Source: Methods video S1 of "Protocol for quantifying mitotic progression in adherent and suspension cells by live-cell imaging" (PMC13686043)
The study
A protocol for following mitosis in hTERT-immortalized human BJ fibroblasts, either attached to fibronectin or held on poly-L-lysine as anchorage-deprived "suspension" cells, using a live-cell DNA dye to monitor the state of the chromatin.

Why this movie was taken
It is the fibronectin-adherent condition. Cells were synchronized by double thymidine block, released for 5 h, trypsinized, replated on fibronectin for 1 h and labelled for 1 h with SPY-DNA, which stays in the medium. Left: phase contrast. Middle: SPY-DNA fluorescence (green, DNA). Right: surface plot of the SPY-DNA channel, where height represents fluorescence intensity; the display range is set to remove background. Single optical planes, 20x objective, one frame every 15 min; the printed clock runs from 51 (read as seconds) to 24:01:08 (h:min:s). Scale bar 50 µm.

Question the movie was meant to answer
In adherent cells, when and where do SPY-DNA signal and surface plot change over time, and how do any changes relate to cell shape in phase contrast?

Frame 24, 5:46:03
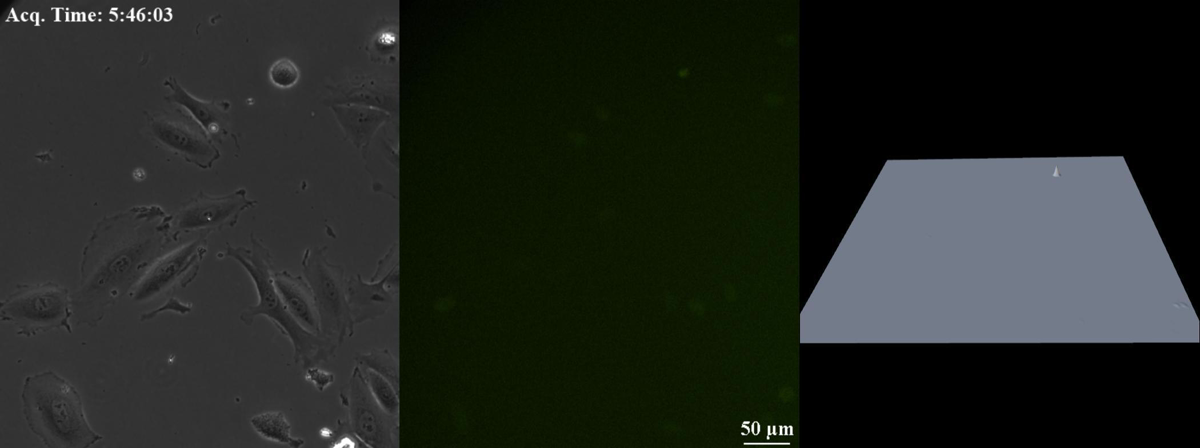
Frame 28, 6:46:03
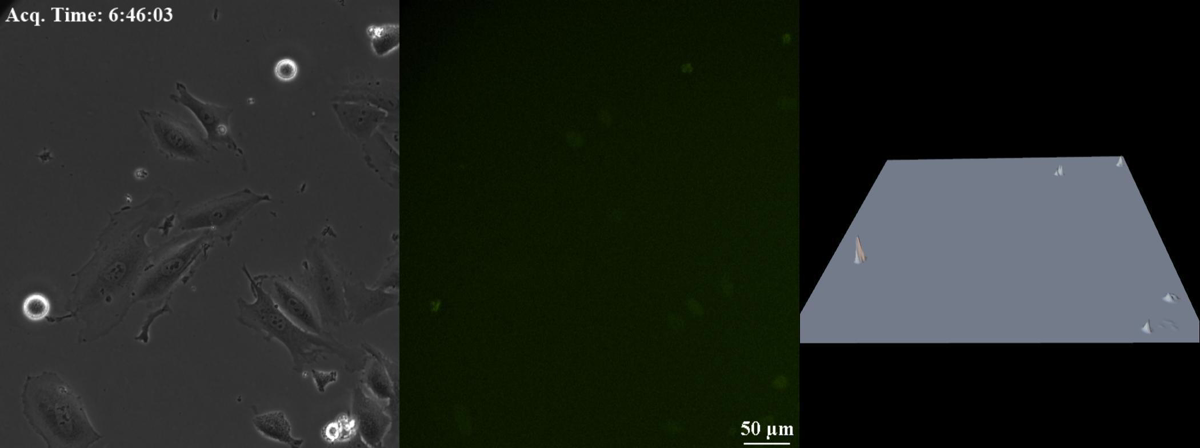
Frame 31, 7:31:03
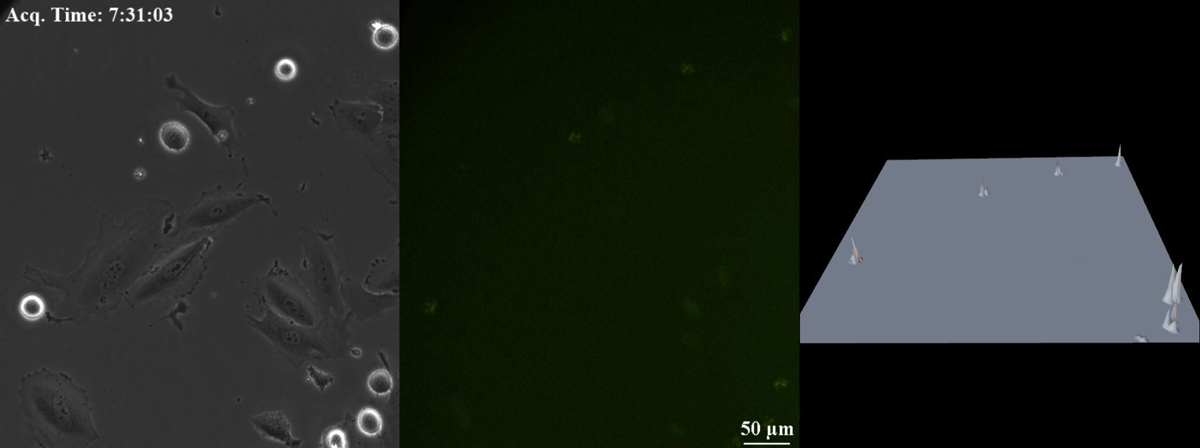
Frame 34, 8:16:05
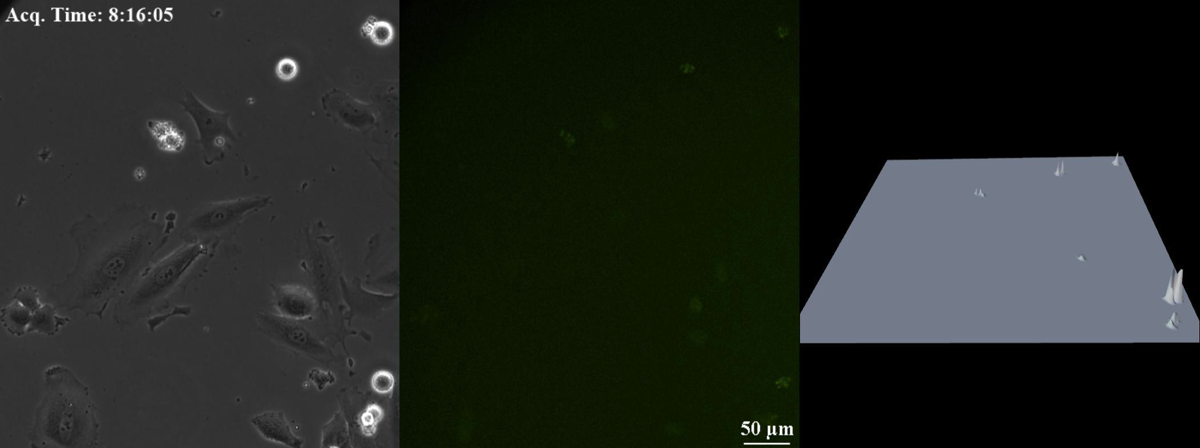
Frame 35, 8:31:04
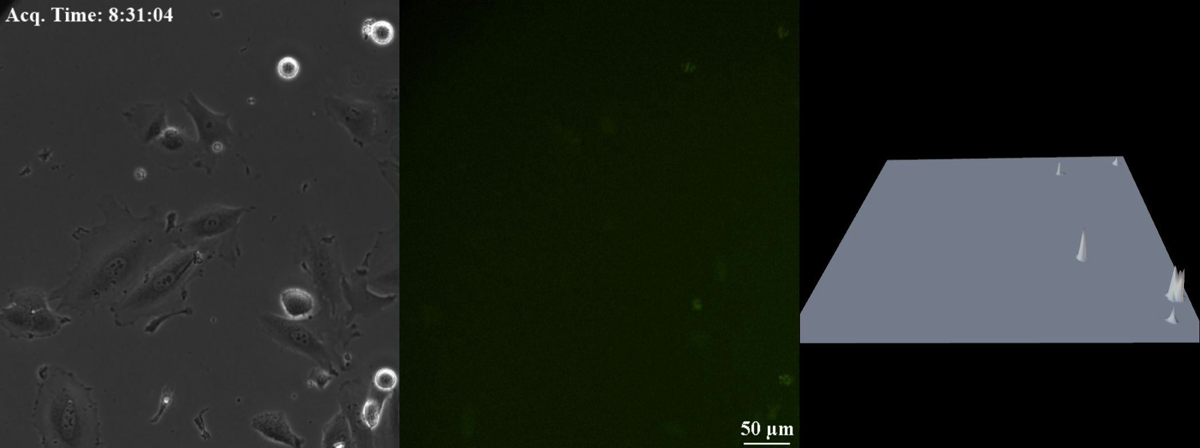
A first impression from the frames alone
A 3.5 h mitotic sphere becomes a horseshoe, then one disc, without two chromatin sets appearing. Seen: the cell is round from 5:46 to 9:16, blebs at 9:31, spreads as a horseshoe around a cleft at 9:46 with one curved DNA band along it, then closes into a single disc and later a spindle with a long, uneven nucleus. Inference: slippage would explain the delay and single nucleus, but the cleft suggests a furrow started on one side and regressed over unsegregated chromatin. The shape may therefore record one-sided furrowing during exit, an intermediate between slippage and failed cytokinesis.

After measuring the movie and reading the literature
A long-delayed cell nearly splits, then re-fuses
One fibroblast whose DNA stayed condensed for about four hours pinched into two lobes as it flattened, then merged back into a single cell with one uneven nuclear mass; none of the seven exits from mitosis that could be followed in this field gave two daughters with equal DNA signal.

What cannot be settled comes first: this movie has one optical plane, 15-minute steps and no furrow or spindle marker, so neither the furrow nor the state of the chromosomes can be tested directly, and there is no dye-free control.

A fibroblast that rounds up to divide normally flattens as two cells. The topmost cell here does not. Its DNA stays condensed from frame 24 to 39, about four hours; six other mitoses measured the same way last 6 to 10 frames against its 16. It blebs, spreads as two lobes around a bright cleft at frame 40, is a horseshoe at 41, a disc by 43, and remains one cell with one nuclear mass to the end. This is 1 of 7 exits that could be followed.

Two details of the first reading fail or weaken. Frames 39 and 40 show notching from the top and a line almost across the cell, so 'one-sided' fits only the later stage. And detected DNA drops from 1938 to about 500-890 during frames 40-42, with a two-lobed mass at 45, so a missed anaphase is not excluded.

Furrow or uneven flattening? A neighbour shows the same bright cleft points in a trefoil, and one becomes a lasting boundary; two other cells flatten as one without a cleft. I infer a furrow that reopened, at about 55%. Slippage with uneven spreading remains the main rival.

The neighbours matter. Of the 7 exits, 5 stayed one visible cell and 2 gave two cells with unequal DNA signal; none gave an equal pair. Three of the seven are harder to read: one at the image edge, one overlapping, one very faint afterwards. The faint one loses most of its signal, 2119 to 464, without visible division, so DNA signal cannot be used as DNA content, and I withdraw it as support. I make no claim beyond this field, and the cause (dye, light, synchronization, trypsin) is untested; published SiR-DNA toxicity does not lengthen mitosis.

The source paper counts this cell as ROI 6 in Figure S1, one mitotic event, without noting failed division. That plot ends at 960 minutes for a 1441-minute movie, as if frames were 10 minutes apart. Main figures could not be opened.

The nearest opened paper is PMC6702736: induced furrow regression in the same BJ cells gives two nuclei and no further mitosis. What remains new is small: an uninduced case after a long delay, with one nuclear mass, in one cell.

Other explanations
1. Slippage with uneven re-spreading and no furrow, about 25-30%. For: long plateau, no anaphase seen, one nuclear mass. Against: lobes almost separated at frame 40, refractile cleft, 2 exits that flatten with no cleft.
2. Anaphase missed between frames or out of focus, then ordinary furrow regression with the sets merged. Nested in the best explanation and about as likely as the unsegregated version. For: 15 min gaps, more than half of the DNA signal lost at frames 40-42, two-lobed DNA at 45. Against: never a clear two-nucleus stage; right-hand signal at 41-44 is only z 1.6-2.1.
3. Multipolar or entangled mitosis, compatible with rival 2. For: trefoil exit in one neighbour and multi-spot chromatin. Against: the focal cell makes two lobes.
4. Apoptosis, under 2%: the cell survives to frame 97.
5. Focus, drift or compression artefact, about 3%: neighbours stable.
6. A distinct 'one-sided furrow' intermediate (first reader), about 10%: 1 of 7, and frame 40 looks furrowed nearly across.

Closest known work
NEAREST OPENED: PMC6702736 (keyword passages; earlier work with the same cells). BJ fibroblasts whose furrow regresses after cytochalasin D, or after detachment and re-adhesion, become bi-nucleated and do not re-enter mitosis. Same: BJ cells, furrow regression, no later mitosis. Left as new: no furrow inhibitor, a preceding delay of about 4 h, and one nuclear mass rather than two, in one cell.

Others:
- PMC5177604 (opened, passages): local ECT2 recruitment in anaphase human cells gives a unilateral furrow that does not complete. Differs: optogenetic, ECT2-depleted, in anaphase.
- PMC10509460 (opened): SiR-DNA plus light causes severe anaphase bridges and obstructs segregation and cytokinesis. Differs: other dye and light; effect drops at 5 min intervals; mitotic duration unchanged, so it does not explain the delay.
- PMC10620154 (opened, passages): strong illumination prolongs human mitosis. Differs: high light dose.
- PMC5962532, PMC7349700, PMC9016623, PMC4949487 (search abstracts only): dye-induced G2 arrest; unilateral furrows in multinucleate Dictyostelium; adhesion-dependent furrow asymmetry in HeLa.

My searches cover titles and abstracts only; no match for a furrow regressing over unsegregated chromatin after a spontaneous delay was found there.

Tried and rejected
- Absence of two DNA spots as proof of no anaphase: rejected, because more than half of the DNA signal is undetected at frames 40-42.
- Strictly one-sided furrow: rejected on enlarged frames 39-40.
- Integrated DNA signal as ploidy (used as weak support in my first draft): now dropped, because late B falls 2119 to 464 without visible division and the signal also rises with time.
- Dye toxicity as the cause: not adopted; published effects need denser illumination and do not lengthen mitosis.
- Suspension movie as a negative control: not adopted.
- Lower-right mitoses: excluded from counts, several touching cells.

